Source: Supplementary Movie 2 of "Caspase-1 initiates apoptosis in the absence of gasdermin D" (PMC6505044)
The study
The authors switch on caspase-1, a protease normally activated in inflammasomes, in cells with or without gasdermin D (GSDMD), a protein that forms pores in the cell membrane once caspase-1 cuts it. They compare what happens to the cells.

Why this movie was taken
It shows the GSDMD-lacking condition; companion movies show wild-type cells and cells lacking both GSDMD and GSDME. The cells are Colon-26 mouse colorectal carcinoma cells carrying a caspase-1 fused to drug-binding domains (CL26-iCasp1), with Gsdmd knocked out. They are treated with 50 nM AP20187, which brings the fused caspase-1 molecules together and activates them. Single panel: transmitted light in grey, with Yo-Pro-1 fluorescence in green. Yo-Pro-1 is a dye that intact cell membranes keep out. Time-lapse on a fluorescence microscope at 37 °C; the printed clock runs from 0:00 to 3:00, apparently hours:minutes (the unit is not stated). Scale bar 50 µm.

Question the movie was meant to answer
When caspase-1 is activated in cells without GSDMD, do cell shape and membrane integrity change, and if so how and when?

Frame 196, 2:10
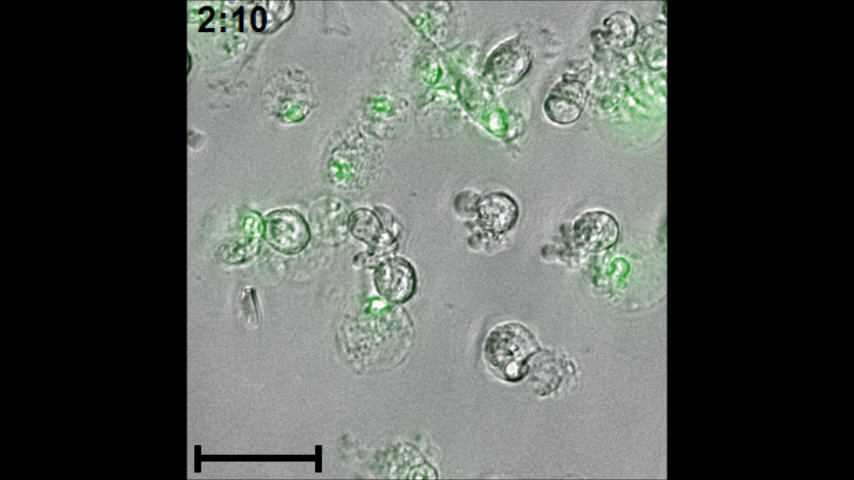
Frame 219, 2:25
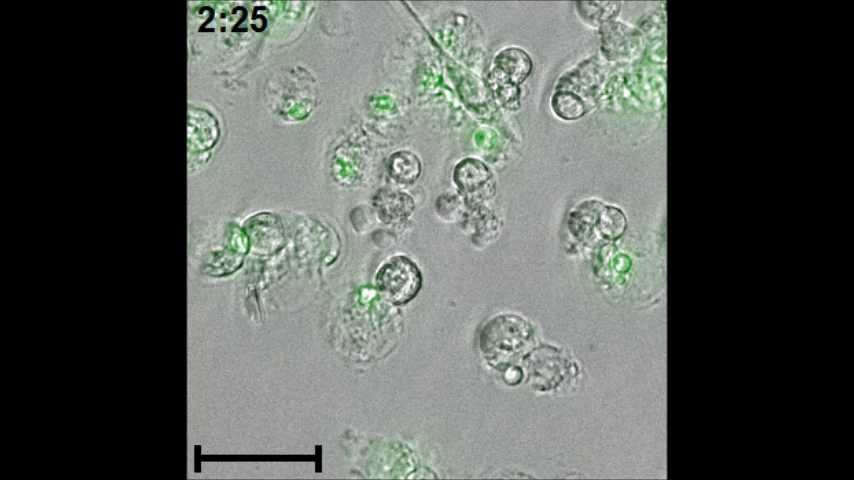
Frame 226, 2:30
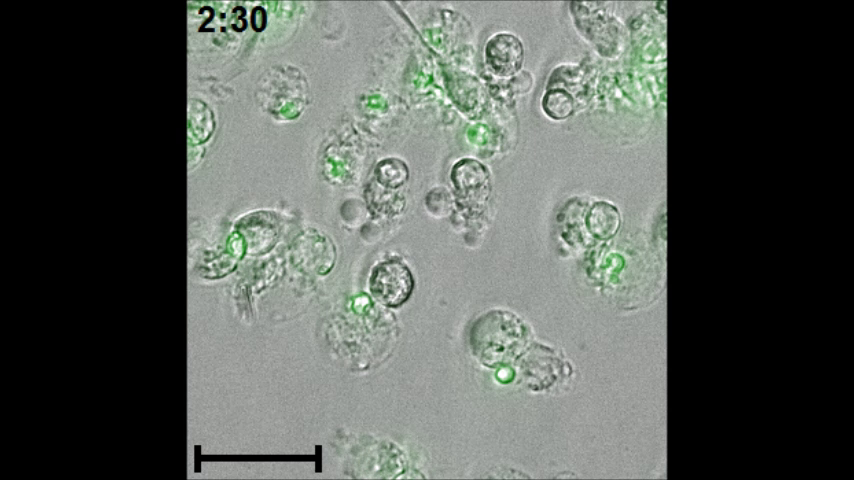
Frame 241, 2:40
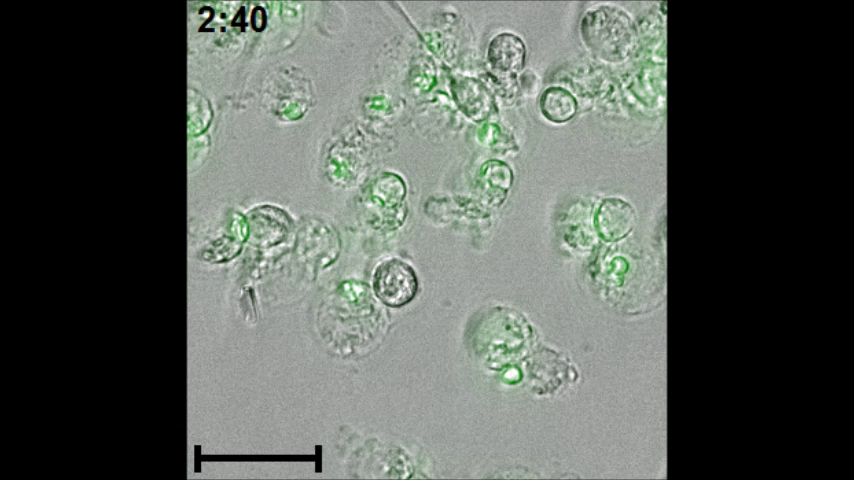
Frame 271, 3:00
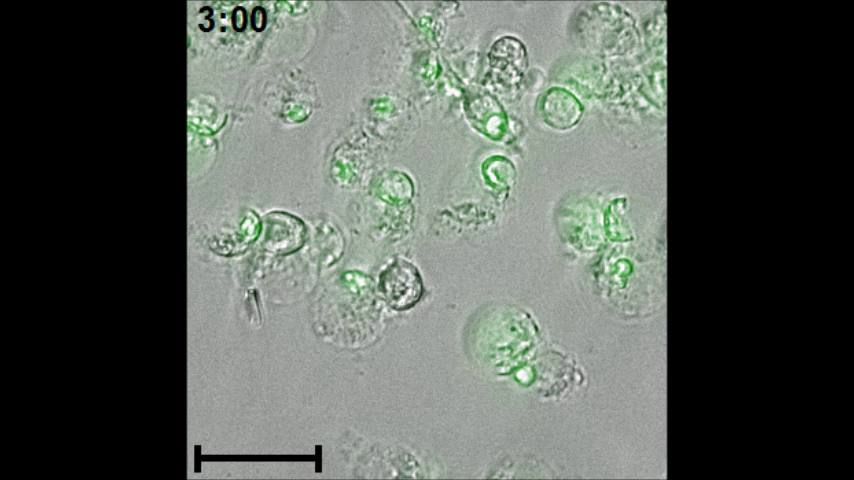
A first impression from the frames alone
Dye-positive spheres end as stiff-looking C-shaped shells. The swollen sphere beside the large ghost opens on one side by 2:45 and stays a curved, jagged half-shell until 3:00. The central sphere also becomes a thick crescent. A torn fluid bilayer would be expected to retract, reseal or form vesicles, so a persistent cup suggests mechanical support: a lamina, a protein-fixed cortex, or chromatin condensed against an envelope. The rim brightness may be partly an overlay effect on dark edges, but the loss of one side is visible in transmitted light.

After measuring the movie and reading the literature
One dying-cell sphere opens into a cup
In a film of dying cells lacking gasdermin D, one of three dye-rimmed spheres that were followed swells, loses sight of one side and stays cup-shaped for the last 15 minutes; what the sphere is and what holds its shape were not tested.

Only one of three dye-rimmed spheres followed turns into a cup, and the tests that would explain it are missing. There is no nuclear, lamin, actin or membrane marker, no focal stack and no mechanical measurement. The interpretation, that something mechanically supports the shell, therefore cannot be judged.

Caspase-1 activation in these cells causes blebbing, then lysis that the paper attributes to GSDME. The movie holds one image per five minutes, so the cup rests on four images.

In the right-hand cell a smooth lobe separates at 1:50. It swells from 13.9 um at 2:30 to 17.2 um at 2:45 as dye enters. Its right rim fades to near background while the left rim keeps contrast. A cup with sharp free tips remains, keeping an extent of about 12 by 17 um to 3:00, although its wall flattens and its tips fold. It persists; stiffness was not measured.

The central sphere gathers dye into a thick crescent, but a dyed disc with a faint margin remains on the other side. Its opening is not confirmed. The top-right sphere swells to 16.4 um and stays closed.

The favoured reading is a nucleus whose chromatin lies against one side and which gives way elsewhere. Dye was indeed one-sided before the opening. Several measurements weaken this. Rim contrast fades gradually before the gap. Dye inside does not fall after the apparent opening. Edge darkness predicts the surviving side about as well as dye does. The top-right sphere is equally one-sided but does not open. A cortical apoptotic body, or a closed sphere with one side optically lost, remains possible. The green overlay exaggerates dark edges but does not create the gap, which is in the red channel.

Neither of the two other movies shows a cup in the frames viewed. These are other genotypes, one movie each, so no genotype effect is claimed. Stills of another Gsdmd-knockout field show rims or caps but no clear cup.

The source does not describe the cup in the text passages, Figs 2 and 3, or Supplementary Figs 3 and 5. Other figures with the same line were not opened. The nearest opened paper reports nuclear expulsion from apoptotic cancer cells; local nuclear rupture in apoptosis is reviewed. What is left is one unexplained half-shell, worth a focal stack with histone and lamin markers.

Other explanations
1. Apoptotic body or plasma-membrane blister with a protein-fixed cortex and nucleic acid against it (about 0.25). For: appears as the cell blebs into lobes, and double-knockout cells have similar smooth bodies. Against: strong one-sided dye; ghost membranes unlabelled. Not excluded.
2. Still-closed sphere whose far side lost optical contrast or left focus (about 0.2). For: contrast fades before the gap, internal dye does not fall, one focal plane. Against: sharp free tips, flattened wall and folded edge beside a sharp opposite rim. Not excluded.
3. Overlay artefact alone (about 0.05). Against: the gap is in the red channel and the dye asymmetry survives correction.
For the central sphere, a crescent inside a closed body is preferred (about 0.75).
Persistence alone does not prove a lamina: lysed ghost outlines in Movie 1 also keep their place and shape for an hour or more.

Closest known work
Nearest opened: PMC10042736 (passages). Apoptotic mouse and human cancer cells expel chromatin, with Padi4-dependent nuclear-envelope disruption and chromatin expansion. Same: nuclei of dying carcinoma cells open, if this sphere is a nucleus. Differs: there chromatin expands; here a compact dyed cup persists. What is left as new: one half-shell, unexplained.
PMC8508646 (opened, passages): review; apoptotic nuclear bubbles form in lamin-depleted regions and rupture, and caspase-mediated nuclear opening coincides with chromatin condensation in erythroblasts. Same: local opening. Differs: no post-lysis half-shell in the passages read.
PMC5216131 (opened, passages): caspase-3 cleaves GSDME (DFNA5) and blebbing cells balloon. Same death sequence; no nuclear shell in the passages read.
PMC2713420 (opened, passages): lamina breakdown and DNA laddering are separable events downstream of caspase-3. Background.
PMC6138659 (not opened, abstract): chromatin swelling drives NET release.
PMC12697764, PMC6288192 (not opened, abstracts): secondary necrosis and GSDME.
The ring/necklace/collapse staging of apoptotic chromatin is recalled only; searches did not retrieve it.

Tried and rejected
Overlay as sole cause: rejected. Dark angular bins as a gap measure: found a gap already at 2:35, where the rim is thin and bright, so replaced by peak-to-trough contrast; the early fading is reported as evidence against. Circle fits on the central sphere and an undyed cell jumped between objects and are not used. Dye asymmetry as predictor of the opening side: not established, since edge darkness predicts about as well and the top-right sphere is a counter-case. The central sphere as a second opened shell: not supported.

